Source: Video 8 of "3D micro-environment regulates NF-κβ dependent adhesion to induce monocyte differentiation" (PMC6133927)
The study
The authors culture monocytes and related cell lines with chemical inducers, or in liquid or gel surroundings, and examine how adhesion, signalling and differentiation into macrophages are related.

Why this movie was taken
It is part of a set comparing the contacts that control and inducer-treated cells make with the glass. RAW 264.7 cells (mouse macrophage-like line) were used because they transfect better than THP-1 monocytes. This cell expresses Paxillin-GFP (shown in grey; paxillin is a focal adhesion protein) and was treated with PMA, a chemical inducer; Video 7 is the untreated control. According to the matching figure, treated cells were imaged about 1 h after seeding and induction. Single panel, TIRF microscopy (100x objective, 488 nm laser, penetration depth 70 nm), so only fluorescence close to the glass is seen. 60 frames; the frame interval and total duration are not stated, and there is no printed clock or scale bar.

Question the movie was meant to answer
How do the Paxillin-GFP-marked adhesions of a PMA-treated cell behave over time, and how long do individual ones last?

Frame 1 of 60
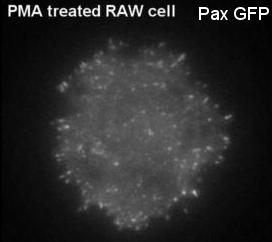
This is the underside of a RAW 264.7 macrophage-like cell that has attached to glass and spread. Such cells hold on through integrins, whose clustered cytoplasmic tails recruit talin, paxillin and kinases such as FAK or Pyk2, linking the matrix or glass to actin. Paxillin is an early-arriving scaffold that exchanges with a cytosolic pool, so Paxillin-GFP reports where adhesions assemble and, as it leaves, where they disassemble. PMA mimics diacylglycerol and activates protein kinase C, which in leukocytes is known to promote integrin activation and clustering, and spreading. The experiment asks whether the resulting contacts persist or turn over quickly.

About an hour after seeding, the cell has a broad, roughly round footprint without an obvious front or rear, so it appears to be spreading in all directions. Paxillin is gathered into many small puncta, densest along the scalloped margin, with a few short streaks there pointing outward, probably aligned with actin pulling inward. Fainter dots lie under the cell body over a diffuse haze, likely paxillin not bound in adhesions. Most sites resemble nascent adhesions or focal complexes rather than long, mature focal adhesions; the crowded dots in one marginal lobe could alternatively be podosome-related. One frame cannot reveal their lifetimes.

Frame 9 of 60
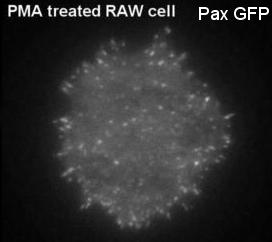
The cell is remodelling its adhesions one by one while its overall footprint stays nearly constant. One sector at the top of the margin advances, and it does so by a jump: a paxillin punctum appears at frame 7 about a tenth of a cell diameter beyond the outermost contact there, brightens through frame 9, and a second punctum then appears between it and the old edge. Probably, actin polymerisation pushes a small protrusion forward above the glass, its tip touches down, and newly engaged integrins there recruit paxillin. Just beside it, a long streak loses its continuous paxillin and dims into separate spots, suggesting partial disassembly. On the opposite flank, paired spots become a short radial streak, as expected if paxillin is added along an actin bundle under tension.

Lifetimes already differ. Several marginal contacts and one spot under the cell body last throughout, whereas many other central dots fade or appear within a few frames, perhaps brief integrin clusters or membrane moving in and out of the thin TIRF layer. Because most of the margin holds still, my earlier impression of spreading in all directions is weakened.

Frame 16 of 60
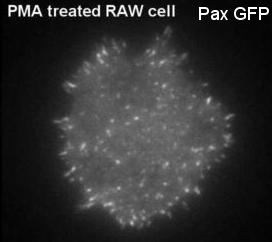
The cell is now reinforcing contacts it already has rather than gaining ground. Along the upper-left margin, paxillin spots gradually become brighter, outward-pointing streaks, and similar streaks strengthen on the lower-left edge. Probably actomyosin pulls on integrin-bound bundles there, and the tension promotes further paxillin recruitment along them; merging of neighbouring small clusters could give the same shape. The upper protrusion that was advancing has stalled: its tip contact persists and elongates without new puncta forming beyond it, and after about frame 12 it loses roughly a quarter of its brightness.

Reinforcement is selective. One left-flank streak shortens from its outer end, so it ends up slightly further inward, consistent with paxillin leaving distally while the proximal part stays attached.

Under the cell body, two bright spots last throughout, another appears early and remains, and others fade. Central contacts are therefore not uniformly brief, as my last note implied: some are stable enough to be real adhesions, though paxillin alone cannot distinguish these from podosome-like contacts.

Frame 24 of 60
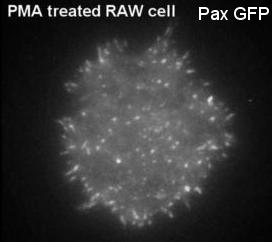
The cell is adding contacts under its body within a nearly unchanged footprint. The number of distinct paxillin clusters beneath the central part rises from about 20 to about 26 per frame, while the number along the margin hardly changes. Diffuse paxillin at the glass has also been rising since the start, about twice as much under the centre as near the edge, so the underside is probably settling closer to the glass; that could let new integrin clusters engage or simply bring existing ones into the thin TIRF layer. One central spot persists and intensifies, but many small clusters flicker.

The margin keeps reinforcing selected contacts. On the upper-left margin, neighbouring spots give way to one long radial streak that persists, while the contact at the left corner loses paxillin. This weighs towards the merging I raised earlier, although growth along a shared actin bundle under tension would look similar. On the right flank, a separated pair becomes an oblique, more continuous streak. A nearby marginal contact dims, is surrounded by small new puncta, then brightens beyond its starting level, so a contact can lose and regain paxillin without being dismantled. The upper protrusion's tip fluctuates but ends as bright as it began, while contacts strengthen on its right shoulder.

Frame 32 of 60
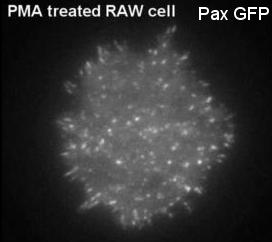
The cell is exchanging contacts within a nearly fixed outline, and reinforcement at one site does not guarantee stability. On the right flank, the oblique streak I described as more continuous separates again into two paxillin spots within a few frames, so the joining was reversible. The bright contact further up that margin gradually loses paxillin, while a small contact below the dividing streak gains it and stays bright. This local divergence suggests separate assembly and release rather than a uniform change in PKC signalling.

The upper protrusion keeps its tip contact, and a small punctum appears just beyond it at about frame 26, so the tip still engages the glass. Most contacts at its base stay in place, while two fade.

Under the cell body, the long-lived bright spot persists, whereas another contact appears for only a few frames. The number of central contacts no longer rises. Small clusters there give way to a loose line of puncta, perhaps following an actin bundle or a membrane ridge close to the glass, or lined up by chance; paxillin alone cannot tell which.

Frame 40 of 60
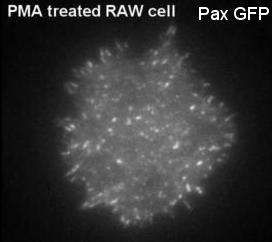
The cell is converting some of its round contacts into elongated ones, while its edge begins to withdraw at one place. Between the upper-left margin and the upper protrusion, the concave stretch of margin retreats by about a twenty-fifth of the cell's diameter, starting at about frame 33, whereas the contacts on either side stay put. The membrane there has either retracted between its anchors or lifted out of the thin TIRF layer. Elsewhere the footprint is nearly fixed.

Under the right side of the cell body, one paxillin spot becomes a bright oblique streak within the first few frames and keeps that shape, and a second, nearer the right flank, stays bright and lengthens. Elongation probably reflects paxillin added along an actin bundle under tension, and shows that focal-adhesion-like shapes are not confined to the margin. A round spot between these two fluctuates and ends dimmer. At the lower-right edge, an irregular cluster condenses into a compact radial streak. The long upper-left streak, however, shortens at its outer end and becomes paired pieces, another sign that elongation is reversible.

Several central spots, including the longest-lived, persist throughout. The loose line of puncta becomes less obvious, but its strongest puncta keep their own positions, so it may be a row of separate contacts rather than one structure.

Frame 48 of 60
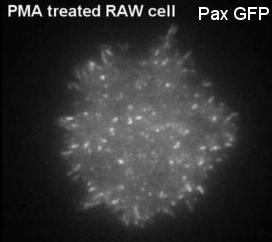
The cell keeps a core of stable central contacts while repeatedly loading and unloading others. Its outline changes little apart from the notch beside the upper protrusion, which retreats slightly further. Under the cell body, five or so bright paxillin spots, including the longest-lived, hold their positions throughout. By contrast, a spot near the upper-left margin brightens, dims and brightens again at the same place, which suggests a persisting integrin site whose paxillin content fluctuates; the diffuse signal around it barely changes, so a rise and fall of the membrane is the less likely cause.

Elongation again proves no guarantee of stability: the oblique streak under the right side, which had kept its shape, weakens late in the interval. A radial streak on the upper-right flank strengthens for a few frames and then fades. Meanwhile, clustered spots at the left margin give way to an outward-pointing streak slightly further along the edge, and a radial streak forms at the bottom, so adhesion is redistributed rather than lost.

The line of central puncta looks clearer again by the end, but several of its members had never left, and they vary in brightness separately. This favours individual contacts that happen to lie in a row, though a bundle beneath them is not excluded.

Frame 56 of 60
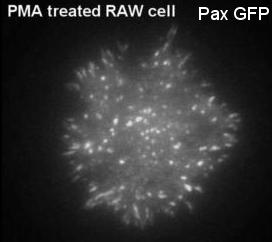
The cell is concentrating paxillin in chosen contacts while withdrawing its basal membrane between some of them. At the upper-left margin, a bright spot gives way to several parallel radial streaks, and at the lower-left and bottom edges patchy contacts become longer, more continuous streaks, probably as paxillin builds up along actin bundles under tension. Meanwhile the left lobe's bright contact breaks into small, dim spots, and the indentation just above it deepens. The membrane there has either retracted or lifted beyond the thin TIRF layer, as at the notch beside the upper protrusion.

Under the cell body, the long-lived spots stay put, and most contacts brighten together late in the interval. This step comes straight after frame 54, which holds no image of the cell. From frame 53 to frames 55 and 56, central contacts gain about a quarter to a third, those nearer the edge less, and those at the rim almost nothing, while the diffuse paxillin is unchanged and the spots do not become narrower. A brighter exposure or sharper focus alone is therefore a poor explanation; real recruitment or closer apposition of the underside remains possible, but an event that coincides with a break in the recording should not be read as a response with confidence. Persistent and short-lived contacts thus continue side by side.

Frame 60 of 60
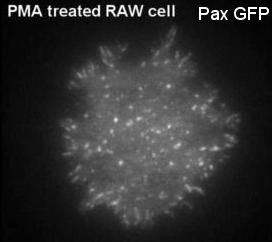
The cell ends the movie still holding a subset of contacts while unloading others. Paxillin at most central contacts drops together within a frame or two, back to about its level before the blank frame, and the number of distinct central contacts falls from about 42 to about 30. The late strengthening I reported last time was therefore a shared, short-lived step, not lasting reinforcement of chosen sites. Beyond that shared dimming, behaviour differs locally: several bright spots under the cell body stay put, the tight central group thins out, and one dot at its right end brightens over the last frames.

At the margin, radial streaks extend on the upper-left edge and multiply on the right shoulder of the upper protrusion. The long lower-left streak breaks into patches, probably partial disassembly along an actin bundle. The indentation above the left lobe stays open but does not clearly deepen further, so withdrawal there has paused.

PMA treatment thus coexists here with both durable and short-lived contacts. Without a frame interval their lifetimes can only be counted in frames, and this cell alone cannot show what PMA changed.

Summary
This macrophage-like cell holds the glass through integrin contacts that recruit paxillin from a cytosolic pool, so each contact can grow, shrink or be lost individually. At frame 1 the cell is already spread, with mostly small puncta, densest at its margin. By frame 16 an upper protrusion has touched down ahead of the edge and stalled, and marginal spots have become streaks, probably as paxillin builds up along actin bundles under tension. From about frame 14 to 25 the number of contacts under the cell body roughly doubles, from about 14 to 28 per frame, and it stays near that level. Diffuse paxillin at the glass rises by about a fifth over the first 25 frames, most under the centre, so the underside is probably settling closer to the glass. Meanwhile the number at the margin falls slowly, from about 45 to 30, partly because some spots join into streaks and the edge withdraws in places. The overall footprint shrinks by only about 5 per cent, but the edge beside the upper protrusion retreats from about frame 33 and the edge above the left lobe becomes indented, most clearly after frame 48, by retraction or by lifting out of the thin TIRF layer. After a blank frame (54), central contacts brighten together for two or three frames and then return. Overall, the cell shifts its hold inward while many contacts keep their places. Elapsed time is unknown.

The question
The movie answers partly. Adhesions in this PMA-treated cell stay largely in place but differ widely in lifetime. When each paxillin cluster is followed, allowing up to two missed frames, about six in ten last three frames or fewer, many of them faint and flickering, while about one in eight lasts 20 frames or more. Some 10 to 35 clusters, depending on how faint a contact is counted, can be followed through essentially the whole movie, both near the margin and under the body, so they last about 60 frames or longer. Streaks often split or shorten, so elongation does not predict stability. Without a frame interval, no lifetime in minutes follows. The untreated cell of Video 7 looks very different: it has fewer, larger, elongated contacts at the tips of thin processes that extend and retract, and few distinct puncta under its body. That fits a PMA effect on the number and placement of contacts, but one cell of each kind cannot establish it, and the lifetimes cannot be compared unless the frame intervals are known.

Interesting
First, central contacts are mostly compact throughout (only about a fifth are elongated), whereas the elongated share at the margin rises from about a third in the first frames to about half from frame 17. About half of those marginal streaks point outward. The cell may build two adhesion types, perhaps podosome-like centrally and focal-adhesion-like at the edge. The shape difference is clear; the identity is uncertain. Podosomes elsewhere turn over with a half-life of 2–12 min (PMC3409539), so the missing frame interval would help. Imaging F-actin and vinculin, looking for actin cores, would test it.

Second, a spot near the upper-left margin is loaded with paxillin, unloaded and reloaded at one place several times (bright at about frames 25–28, 34–35, 43 and 48–53), while the diffuse signal around it hardly follows. Integrins may remain while paxillin is exchanged. Confidence is moderate. Two-colour TIRF with tagged integrin or talin and a membrane marker would test it.

Third, central puncta seem to form a line near frames 32 and 48, but its members sit at fixed places, appear at different times (about frames 12 to 30), and mostly remain to the end with separate ups and downs. The line is more likely a row of individual long-lived contacts than a structure that forms and disperses; a shared actin bundle is not excluded. Confidence is moderate to low. LifeAct imaging and comparison with randomised spot positions would help.

